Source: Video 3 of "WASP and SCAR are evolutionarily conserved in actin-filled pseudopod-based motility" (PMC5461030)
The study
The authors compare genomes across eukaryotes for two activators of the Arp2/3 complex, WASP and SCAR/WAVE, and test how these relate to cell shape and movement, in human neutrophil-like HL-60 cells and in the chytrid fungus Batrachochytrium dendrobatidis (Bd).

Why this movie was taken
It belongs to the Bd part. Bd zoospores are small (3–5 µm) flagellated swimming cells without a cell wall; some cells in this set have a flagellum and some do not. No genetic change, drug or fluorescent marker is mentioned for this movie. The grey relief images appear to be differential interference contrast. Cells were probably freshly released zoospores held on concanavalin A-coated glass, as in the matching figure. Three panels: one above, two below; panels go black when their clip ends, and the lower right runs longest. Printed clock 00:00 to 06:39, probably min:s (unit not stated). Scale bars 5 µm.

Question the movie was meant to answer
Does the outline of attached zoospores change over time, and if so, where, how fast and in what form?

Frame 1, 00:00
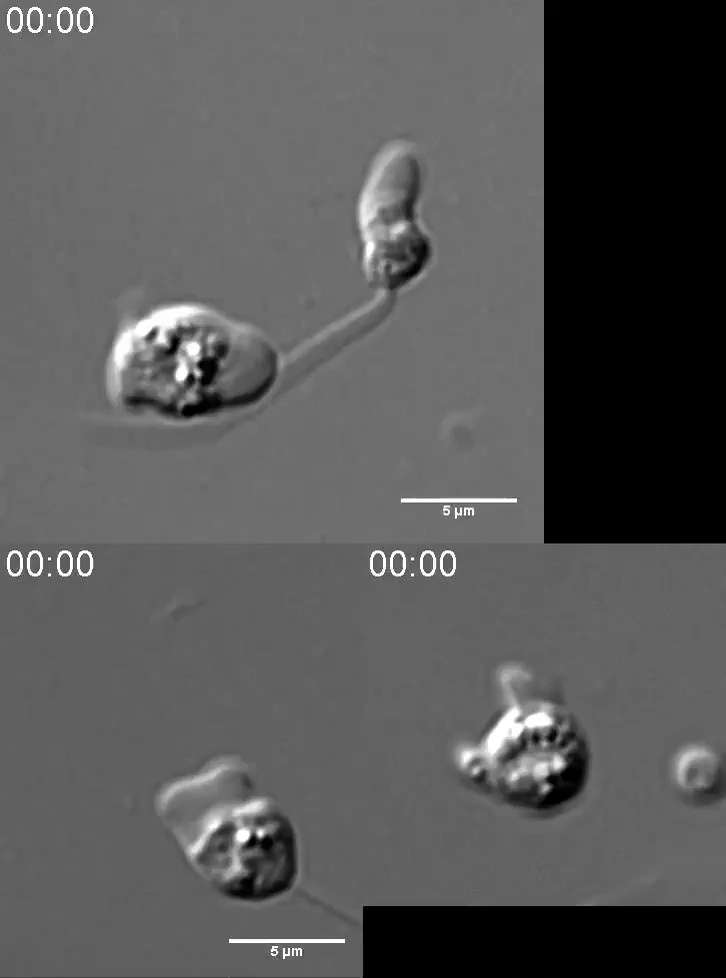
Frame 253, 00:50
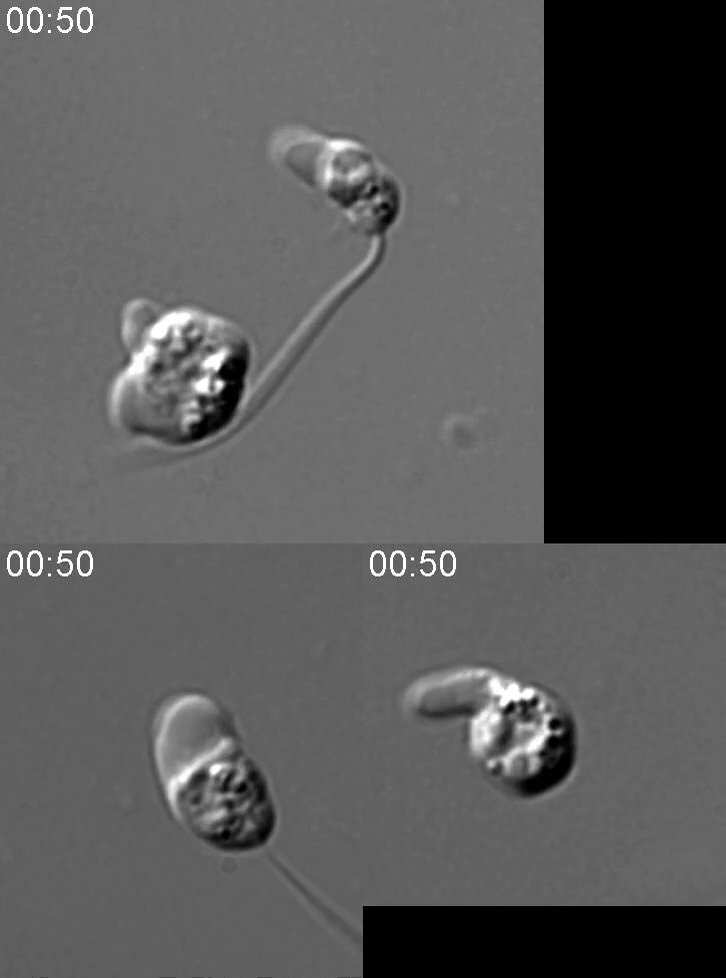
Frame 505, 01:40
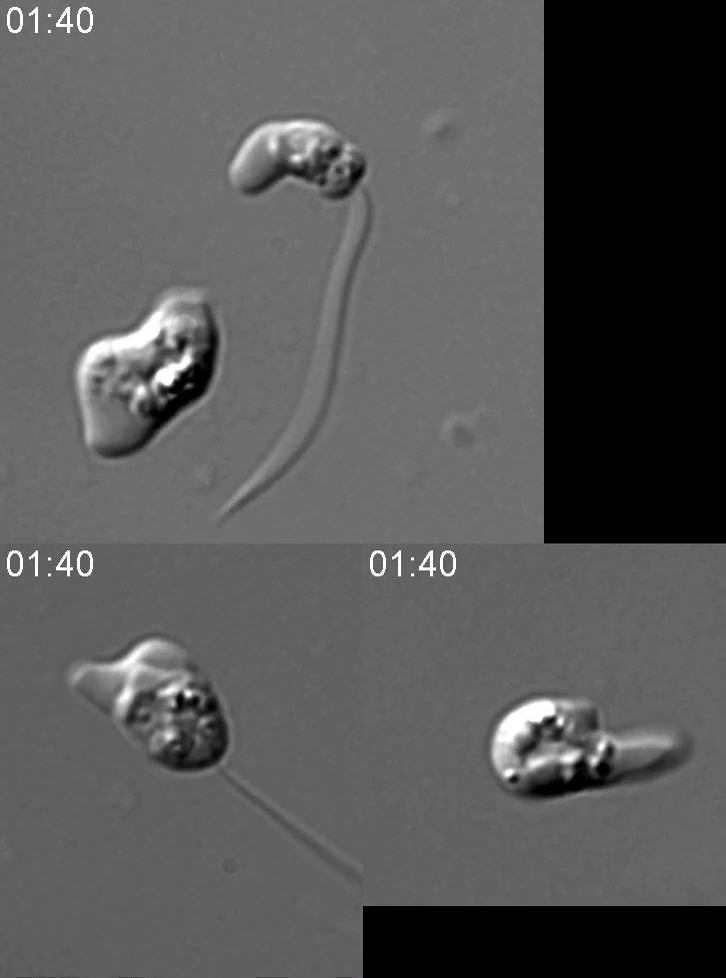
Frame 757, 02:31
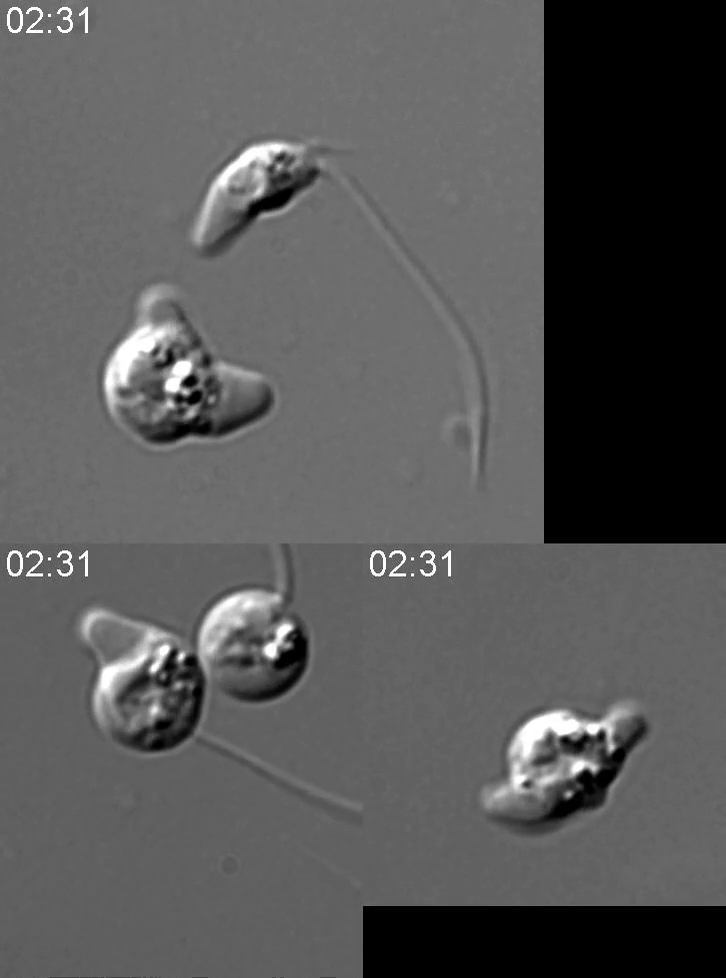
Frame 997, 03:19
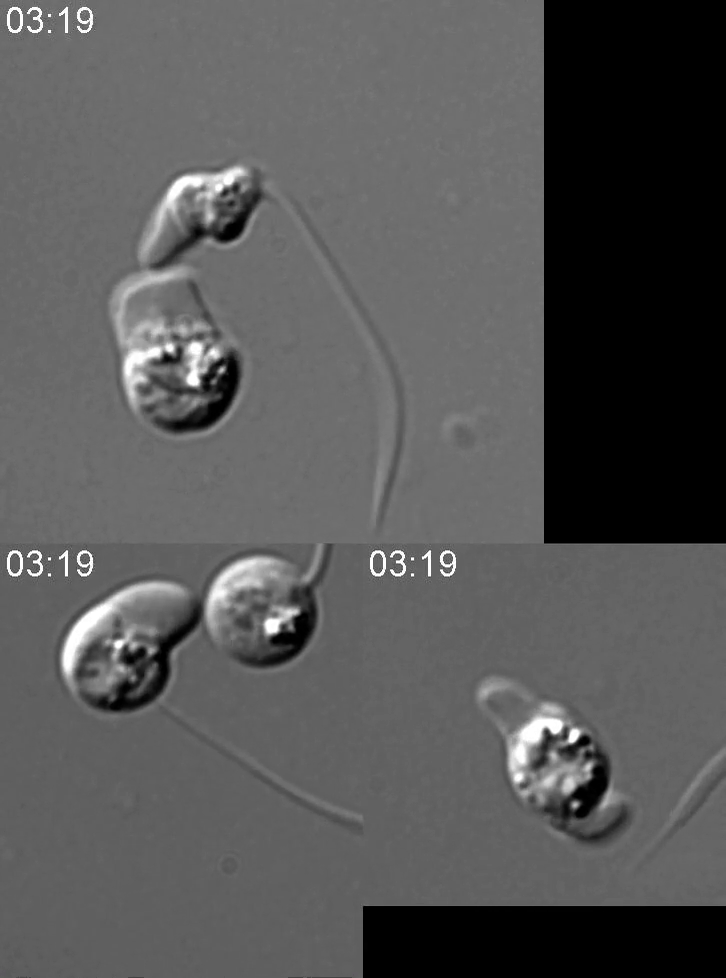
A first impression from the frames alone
The flagellar base may confine protrusion to the opposite part of the edge, while cells without a visible flagellum protrude all round. Seen: in both flagellated crawlers, lobes swing, split and travel but mostly stay away from the flagellar base, and these cells gain ground. The other two use sites around much of the edge and barely travel. Established: the zoospore flagellum grows from a basal body with associated microtubules. Inference: that apparatus could suppress protrusion nearby or supply a lasting rear, turning the same unstable protrusive machinery into directed crawling. Cell size, adhesion and flagellar pushing are confounders, with two cells per group.

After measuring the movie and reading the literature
Crawling chytrid spores keep the flagellum behind
In six of six crawling spores of the frog-killing fungus that kept a flagellum, new bulges formed mostly on the side away from it, while two spores without a flagellum bulged all round and hardly travelled; whether the flagellum causes this is untested.

Zoospores of the frog-killing chytrid swim with one posterior flagellum but can also crawl with actin-filled pseudopods. The first reader saw two flagellated crawlers protrude away from the flagellar base and travel, while two cells without a visible flagellum protruded all round and stayed put, and proposed that the base confines protrusion.

First, what could not be shown. No movie follows protrusion in one cell through flagellar loss: Video 5 shows a retraction, but the cell is round beforehand and the clip lasts 20 s. I also asked whether the front turns before the base. It did in one of four cells and not in the other three, so neither direction of cause is established.

The description holds. I outlined each cell and sorted newly covered area by its position relative to the base. In the two flagellated cells of Video 3, 82% and 73% lay more than 90° from the base. In the two others it was spread all round (directional resultants 0.07 and 0.18). Net travel per 100 s was 6.1 and 3.8 µm against 1.4 and 1.3 µm. The contrast is softer over short times: in 100 s windows the lower-right cell reached resultants up to 0.61, overlapping the flagellated cells.

The flagellated half repeats. In Video 4, four of four crawling flagellated cells put 93-97% of new area more than 90° from the base and about 1% within 60°. In one, the base direction ranged over 324° with the front still opposite. In another, a fixed heading described the front as well as the base did. The half about cells without a flagellum stays at two cells, which also differ in size and perhaps in developmental state.

The paper's own pictures limit a strict rule. Fig. 7A shows a cell crawling straight with no visible flagellum after the first image, and a flagellated cell with lobes beside its base. A micrograph in Fig. 5D shows a large pseudopod next to the flagellum; Fig. S4B has extensions both opposite the flagellum and on its side. A round flagellated neighbour in Video 3 makes no obvious lobes. So in these examples a flagellum is neither enough for a front nor needed for directed crawling.

Ordinary amoeboid polarity is the simplest account, since Bd pseudopods are reported to come mostly one at a time, but an active rear marker is not excluded. The paper shows these very cells, and I found no stated rule on pseudopod position relative to the flagellum there or in passages read elsewhere. The new part is a modest count: six of six flagellated crawlers.

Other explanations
1. The flagellar apparatus, or the organelle mass it anchors, suppresses protrusion nearby (about 25%). For: 4 of 4 Video 4 cells have 0.7-1.2% of new area within 60°. Against: a fixed cell has a large pseudopod next to the flagellum (Fig. 5D); Fig. 7A bottom has lobes on both sides of or beside the base at 90 and 120 s; Fig. 6D has a lobe close to a flagellum; a Fig. S4B cell has an extension on the same side as a looping flagellum, though its insertion is hard to see. Untested mechanism.
2. Cell state confounds the contrast (about 15%): cells without a flagellum may be later, rounding or more adherent. For: one is larger (about 37 µm² against 18 and 27, some flagellum overlap). Only two cells per group, none followed through loss.
3. Flagellar pushing (about 5%): flagella of crawling cells look gently curved in sampled frames; beating was not measured.
4. Measurement artefact (about 5%): the same measure finds all-round protrusion in two cells, so it can see it. Cell A2's earlier 15.9% within 60° fell to 1.2% once leftover flagellum was removed from the mask.

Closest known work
Nearest: PMC5461030 (source, opened): same cells, pictures both classes, states no angular rule in passages read. Left as new: the count and angles only. 
PMC7725310 (opened): 138 Bd pseudopods, mostly one at a time, first inhibits a second; passages read give no position relative to the flagellum. 
PMC7465517 (opened): review of pseudopod and cortex polarity, extended to Bd. 
PMC7213984 (opened): Spizellomyces zoospores with a posterior cilium crawl with actin at the leading edge; no base angle in passages read. 
PMC7895527 (opened): choanoflagellates turn amoeboid after flagellar retraction; basal-body microtubule cage persists but mostly detaches from the membrane. Closest to the proposed mechanism; other organism, bleb-based. 
PMC12818911: search hit only, not opened.

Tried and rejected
The lead-lag claim of my first version: positive in 1 of 4 cells, so dropped as a general statement; lag 0 is partly geometric. 
Two runs gave no output (redone in 12/16 and 30/34). 
A granular-core mask was unreliable. 
A lobe-residue measure was rejected for the small cell because it counted the narrow rear. 
Automatic base finding first missed most bases, redone with wider openings. 
Video 5 as a same-cell test: round before, retraction within about frames 44-52, then deformation and a bump shifting along the edge; no protrusion before and 20 s in all, so it cannot decide. 
Video 4 lower right was cut at 85 s because the cell then rounds up while keeping its flagellum.

